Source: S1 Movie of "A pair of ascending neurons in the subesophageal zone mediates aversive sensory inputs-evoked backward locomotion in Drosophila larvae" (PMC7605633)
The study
The authors use light-gated activation, silencing, anatomy and calcium imaging to study which neurons control the direction of crawling in Drosophila larvae, and how sensory inputs reach them.

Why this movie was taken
It compares freely moving third-instar larvae before and after optogenetic activation of chosen neurons. Three genotypes are listed, presumably shown one after another with title cards (the first reads "Optogenetic Activation Control"): effector control (UAS-CsChrimson without a GAL4 driver), AMB > CsChrimson (a pair of neurons in the subesophageal zone) and MDN-FLP > CsChrimson (descending brain neurons called MDNs). CsChrimson is a red-light-gated cation channel; larvae were fed all-trans-retinal. One larva at a time crawls on agarose, filmed in greyscale under infrared light through a stereomicroscope; there is no fluorescent marker. In this assay 640 nm light is given for 30 s and recording is at 20 frames per second. The red word "ON" presumably marks light on. Playback is 2 times speed. No clock or scale bar is visible in the frames seen.

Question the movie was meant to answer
Does the larva's movement change when the light comes on, how, and does this differ between the three genotypes?

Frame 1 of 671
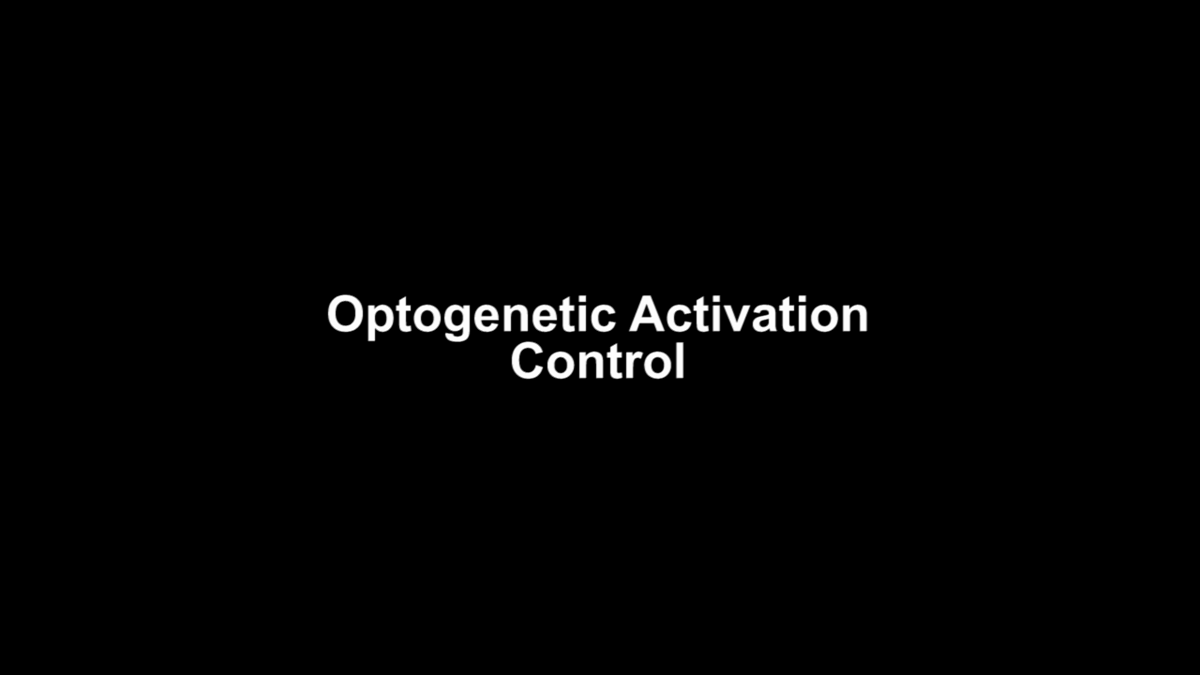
The system is the crawling circuit of the Drosophila larva. From other work, each body segment carries muscles driven by motor neurons in the ventral nerve cord, and segmental interneurons pass activity from one segment to the next. A contraction wave running from tail to head carries the larva forward, while a wave running from head to tail carries it backward. The two rarely overlap, so descending neurons from the brain and subesophageal zone can bias which one the cord produces. MDNs are known to trigger backward crawling in larvae (PMC6097840) and persist into adult flies, where they drive backward walking; what the AMB pair does is what this movie should show.

CsChrimson lets red light depolarize whichever neurons express it, once dietary retinal supplies its chromophore. The opening card announces the control, in which larvae carry UAS-CsChrimson but no GAL4 driver, so little or no channel should be made. This matters because larvae sense light through Bolwig's organs and body-wall neurons, and although their sensitivity to 640 nm is low, a bright light or its heat could itself alter crawling. Any response here would set the baseline for the other genotypes. No larva is visible yet, so its crawling direction and rhythm before light remain unknown.

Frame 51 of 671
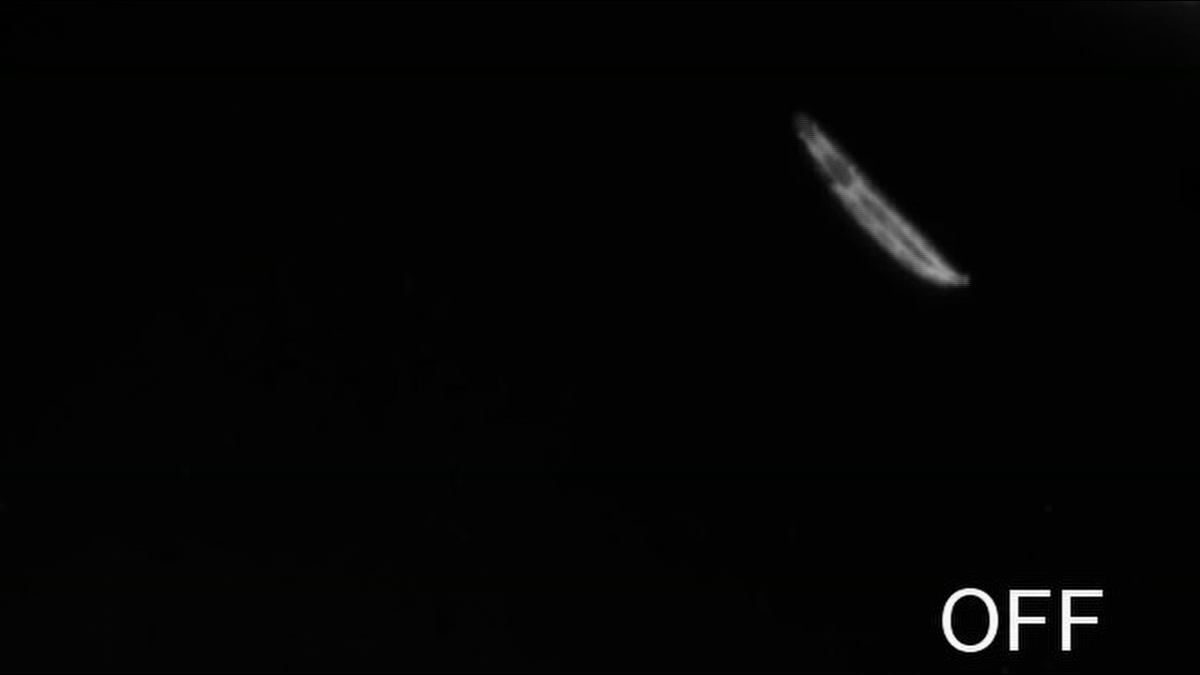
The control larva is now on the agarose with the activating light off, so its nervous system sets its posture without optogenetic drive. Infrared filming light lies beyond the range that opens CsChrimson effectively, and with no GAL4 driver there should be little channel to open anyway. The body is long, slender and gently bowed to one side, which suggests most segments are relaxed and stretched, with slightly unequal muscle tone on the two sides or a shallow turn in progress.

Light scattered by internal tissues, probably fat body and the air-filled tracheae, makes bright bands along the body around darker regions. The dim, tapered end beside the large dark patch is probably the head, and the opposite end, with its small bright projection, probably bears the posterior spiracles. This is the first view of the animal, so it cannot yet show whether it is crawling, or which way contraction waves travel.

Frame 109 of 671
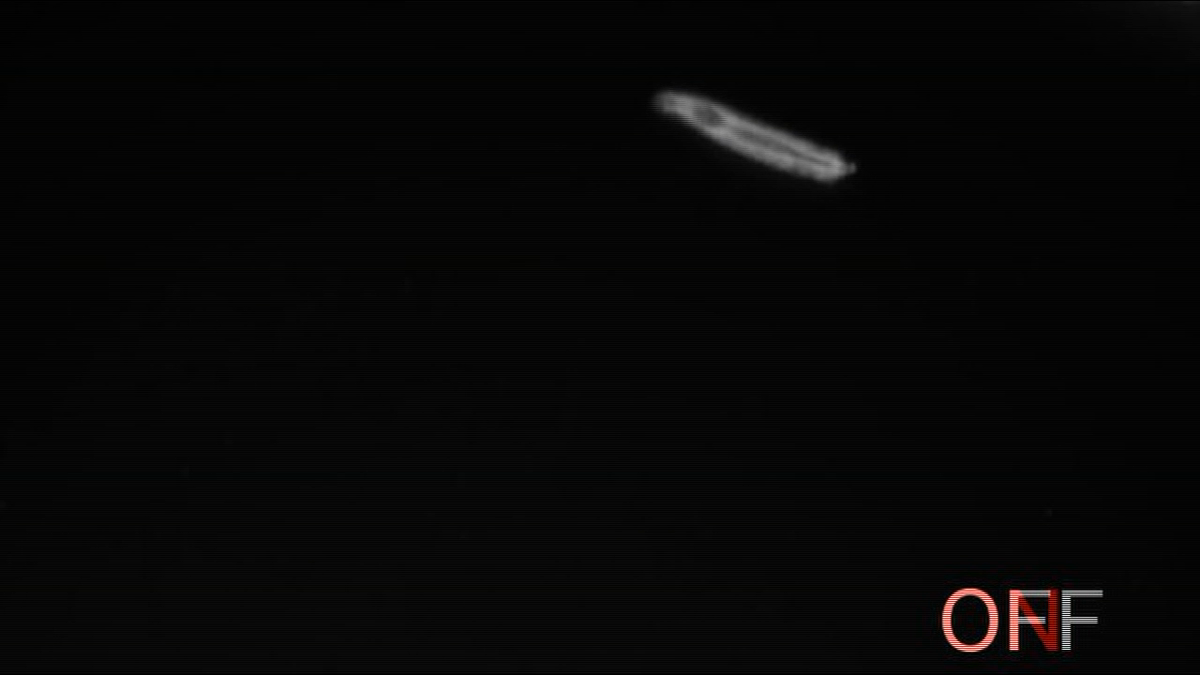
The control larva crawls forward while its activating light is off, and its strides can be followed from tail to head. It advances with the tapered end leading and the posterior spiracles trailing, which supports the head assignment. In each of three strides the tail is pulled up first while the head barely moves, making the rear short, thick and blunt; 8 to 10 frames later the head is pushed out and the body is slender again. The third stride is just reaching its head-extension phase. Strides start every 20 to 24 frames and carry the larva about a quarter of a body length each. This order is what a contraction spreading from posterior to anterior produces, so motor neurons in the cord are probably firing in that sequence.

The larva also steers gradually, turning its front end away from the side it was bowed toward, so that earlier bow was not the start of this turn. Unequal left and right contraction of anterior segments probably redirects it.

The light is only now switching on, as the overlapping labels show, so this is baseline locomotion, with no response to light yet testable.

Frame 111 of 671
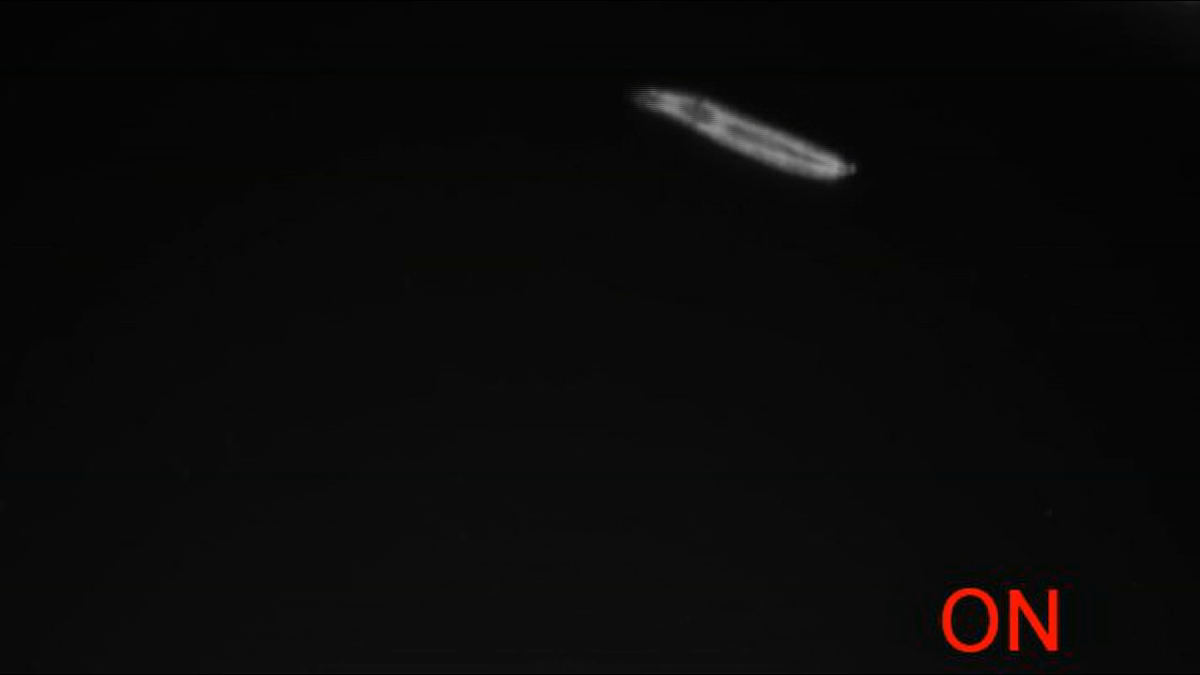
With the light now on, the control larva carries on with the forward stride it had already begun. Its head end pushes forward and narrows while the posterior spiracles stay in place, so the body lengthens from the front with the tail acting as an anchor. Anterior segments are probably elongating as their longitudinal muscles relax, helped by transverse muscle contraction and by body fluid pressed forward from behind. This fits the head-extension phase of a forward stride, and there is no sign of the head pulling back, as would be expected if a backward wave were starting.

The larva shows no pause or sharp bend at light onset either. Without a GAL4 driver, descending neurons should receive little optogenetic drive, so the cord's ongoing rhythm probably continues undisturbed. However, only a moment separates these frames, too short to rule out a slower response to the light through the larva's own photoreceptors or to warming.

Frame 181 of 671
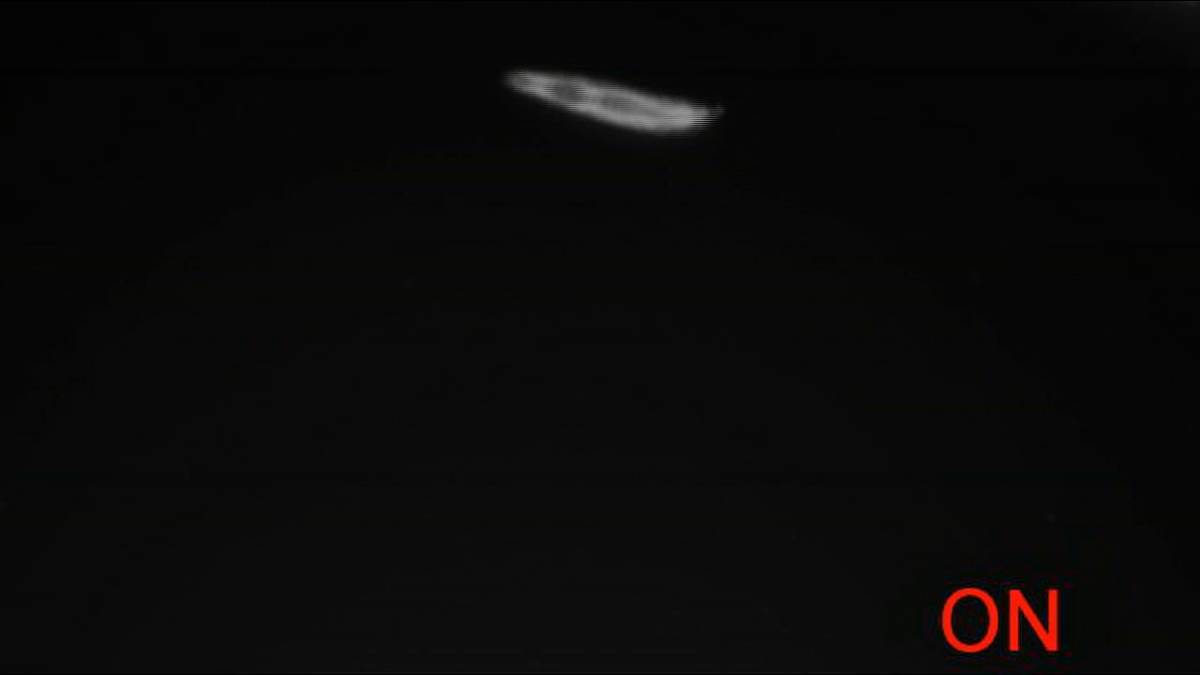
The control larva keeps crawling forward with the light on, so light alone neither stops nor reverses its rhythm over this interval. It completes two strides and begins a third. Each time the tail advances first while the head barely moves, leaving the rear short and stout. The head then extends while the tail stays anchored. By the end the rear is thickening and the tail has moved up again, as expected if another wave is starting at the posterior. Each stride gains roughly a quarter of a body length, so contraction waves are probably still travelling from tail to head.

In both shortened phases the anterior segments bend to the same side, then straighten as the head extends. These are probably brief left-right imbalances in muscle contraction. They do not become a turn to that side; the body axis instead drifts slightly the other way. Similar steering preceded the light, so it need not be a light response. This extends the earlier, brief test at light onset, though light remains on and slower effects cannot be excluded.

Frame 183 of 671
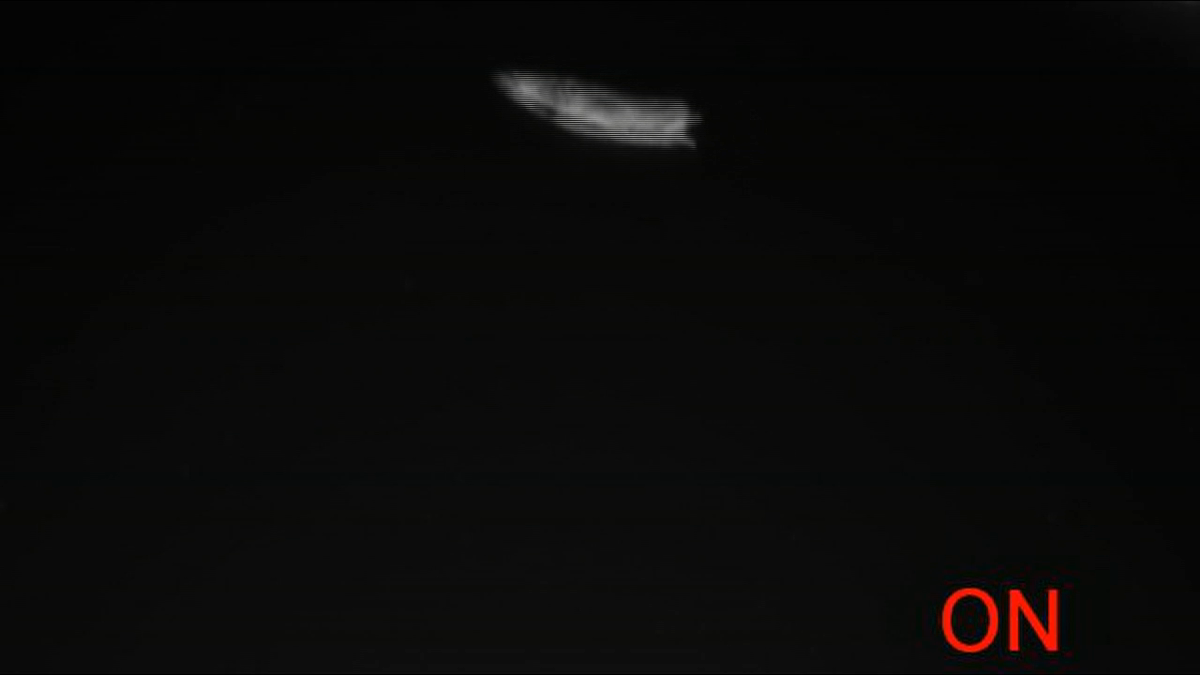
The control larva starts the power phase of another forward stride with the light still on, confirming that the wave suspected at its posterior was real. Its tail moves up by about a tenth of a body length while its head advances less, so the body shortens from behind. The rear changes from tapered to broad and blunt, as expected when posterior longitudinal muscles contract and the fairly incompressible body bulges. Motor neurons of the last abdominal segments are probably firing first, with more anterior segments to follow.

Two small projections now stand out at the tail, probably the posterior spiracles or neighbouring terminal lobes exposed as the rear compresses, although interlacing mixes two instants and may exaggerate them. The head's small advance may reflect tissue and fluid pushed forward by the contracting rear. The body also bows gently along its length, probably from unequal left and right muscle tone. Nothing suggests that light has reversed the wave.

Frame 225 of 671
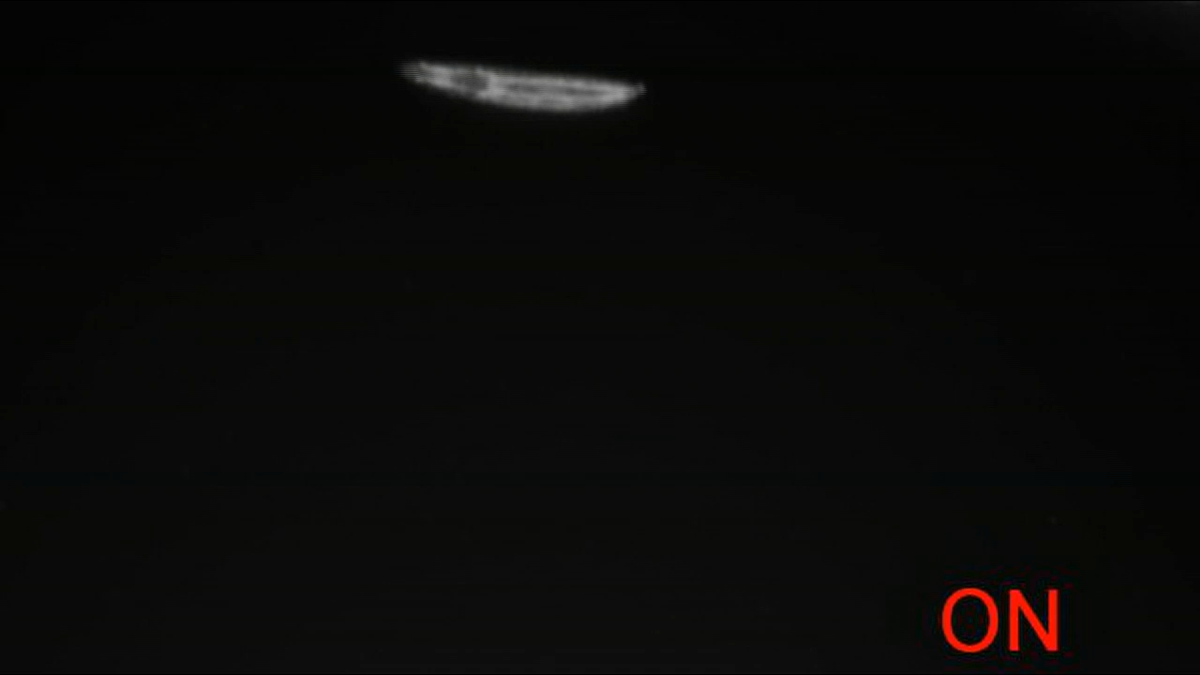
The control larva finishes the stride it had begun, then completes another, so its cord keeps producing forward waves as the light stays on. First the head extends while the tail stays anchored. The tail then starts forward while the head holds still, and moves up quickly as the rear becomes short and blunt. Finally the head reaches out again and the body rests at full length. This tail-first order fits motor neuron activity spreading from posterior to anterior. Each stride still gains about a quarter of a body length, but strides under light have started every 24 to 30 frames, against 20 to 24 before. Any effect of light here is therefore at most a mild slowing of the rhythm, which could also be spontaneous variation.

The two tail projections reappear at the same phase without interlacing, so they are a real, repeated feature of posterior contraction. The head also edges forward while the tail is moving up; other larval work describes a piston phase of the stride in which head and tail move together (PMC9199175), which may contribute here.

The front again bends briefly to the same side, while the heading drifts slightly the other way. Steering therefore continues alongside the rhythm, with no reversal after prolonged light.

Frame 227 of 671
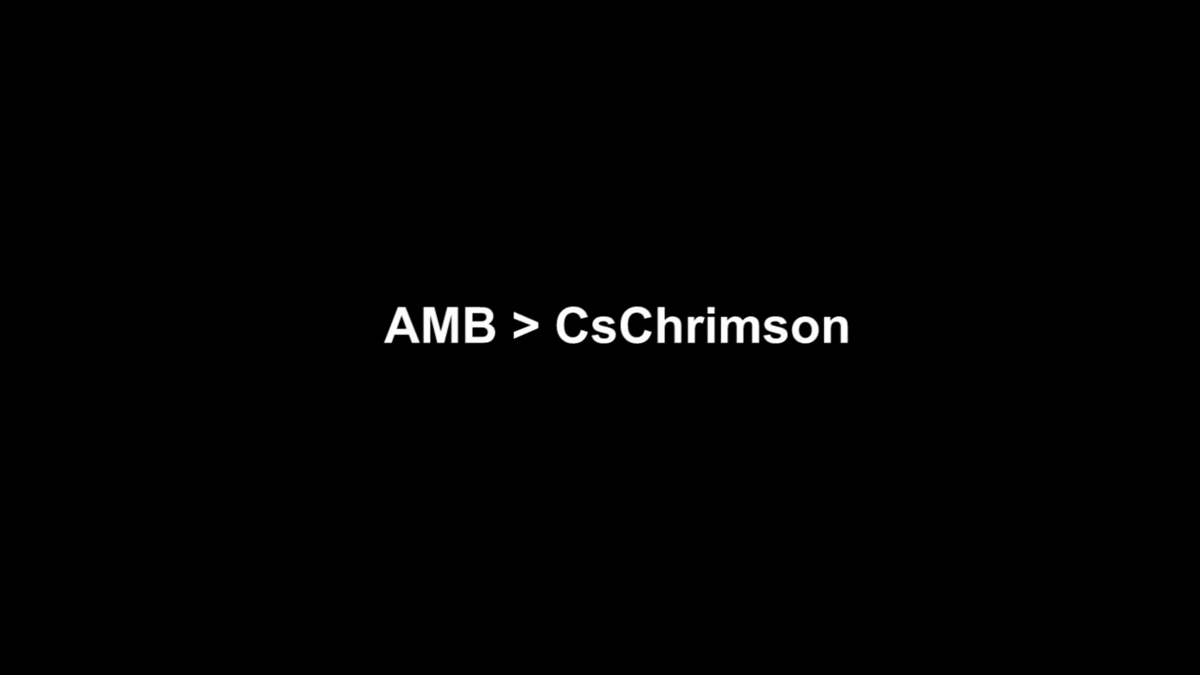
The experiment now moves to a larva whose AMB pair should carry CsChrimson, so red light should depolarize these two subesophageal neurons directly. No animal is visible yet. The control sequence ended with its larva stretched out between contractions, light still on and no reversal seen. In that one animal, red light alone did not override the forward rhythm, although the effect of turning it off was not shown.

The subesophageal zone lies between the brain and the ventral nerve cord, so AMB neurons could affect crawling by acting on the cord or by recruiting brain neurons such as MDNs. If they promote backward crawling, contraction should begin at the head soon after light onset, with the tail moving away from it. A pause, head bend or faster forward strides would suggest a different role. The crawling before light will provide this larva's own baseline.

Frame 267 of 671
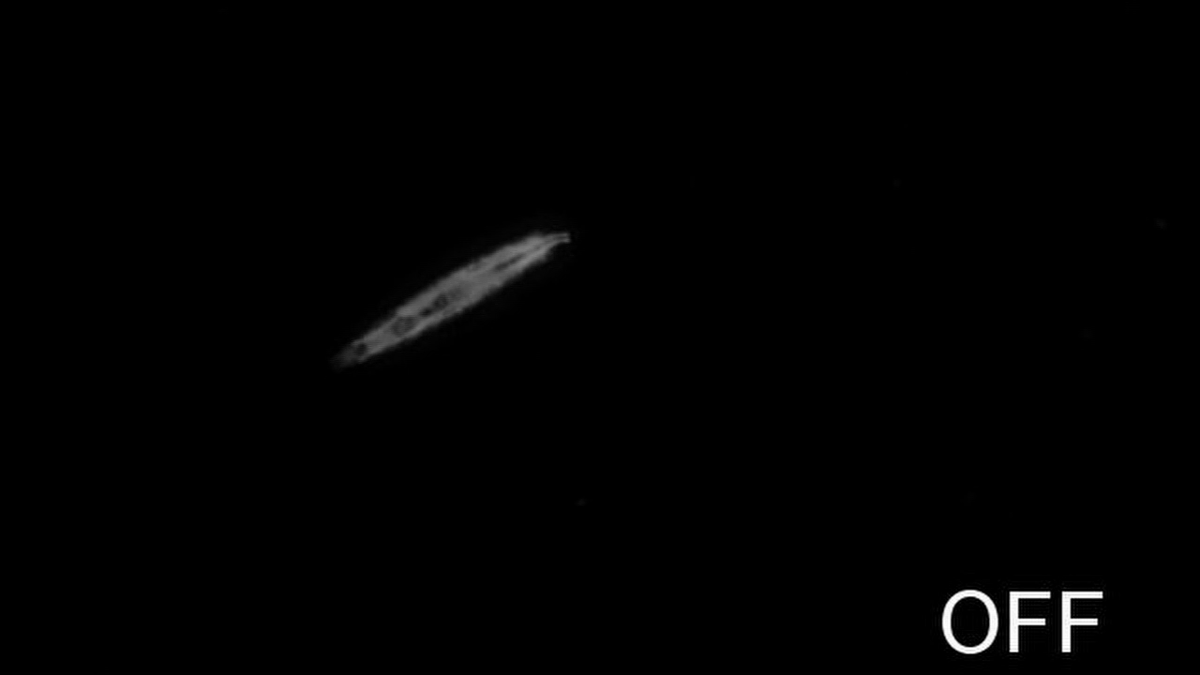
The AMB > CsChrimson larva is now on the agarose with the activating light off, so its AMB neurons should be free of optogenetic drive and its posture reflects its own motor activity. The body is long, slender and nearly straight, which suggests that most longitudinal muscles are relaxed, with similar tone on the left and right. A stretched body like this fits the interval between contraction waves, but one view cannot show whether the larva is crawling or in which direction.

The dim, tapered end near the dark internal patches is probably the head. At the opposite end, two fine parallel projections continue from streaks inside the body, as expected if the dorsal tracheal trunks open at paired posterior spiracles. That supports the spiracle reading over terminal lobes. Because they stand out here in an extended larva, posterior compression is not needed to expose them, contrary to what I suggested for the control. This tail landmark will help to show any reversal once light comes on.

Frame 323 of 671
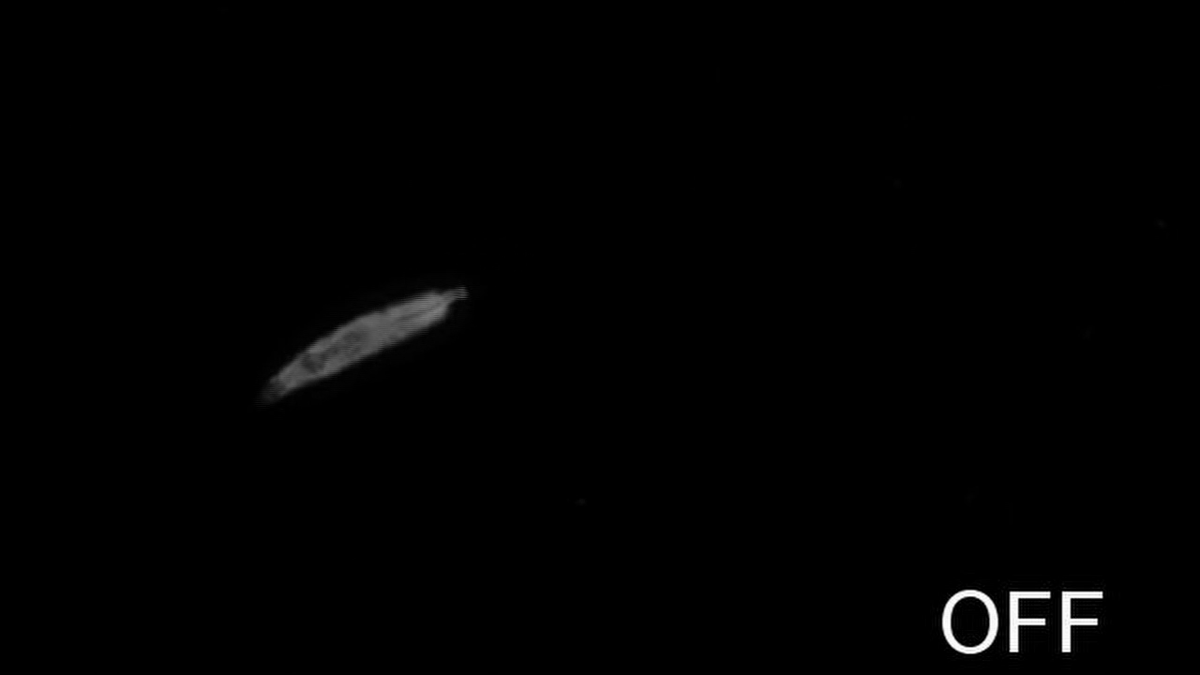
The AMB > CsChrimson larva crawls forward before any activating light, so its cord is already producing a forward rhythm while AMB neurons lack optogenetic drive. The tapered end leads and the paired spiracles trail throughout, confirming the head and tail assignments. The tail steps forward four times, about every 15 frames. The first three steps are each followed some 11 to 13 frames later by a head step, as a contraction travelling from tail to head would produce; the fourth has just pulled the tail up, and its head step is still to come. The strides are short, about a tenth of a body length each. Overall the head gains about a third of a body length and the tail nearly half, leaving the larva shorter than in its stretched starting posture.

By the end the front bends to one side, bowing the body. Anterior longitudinal muscles are probably contracting more strongly on the inner side, though whether this becomes a turn is unclear. With no reversal so far, this forward crawling is the larva's baseline for comparison with AMB activation.

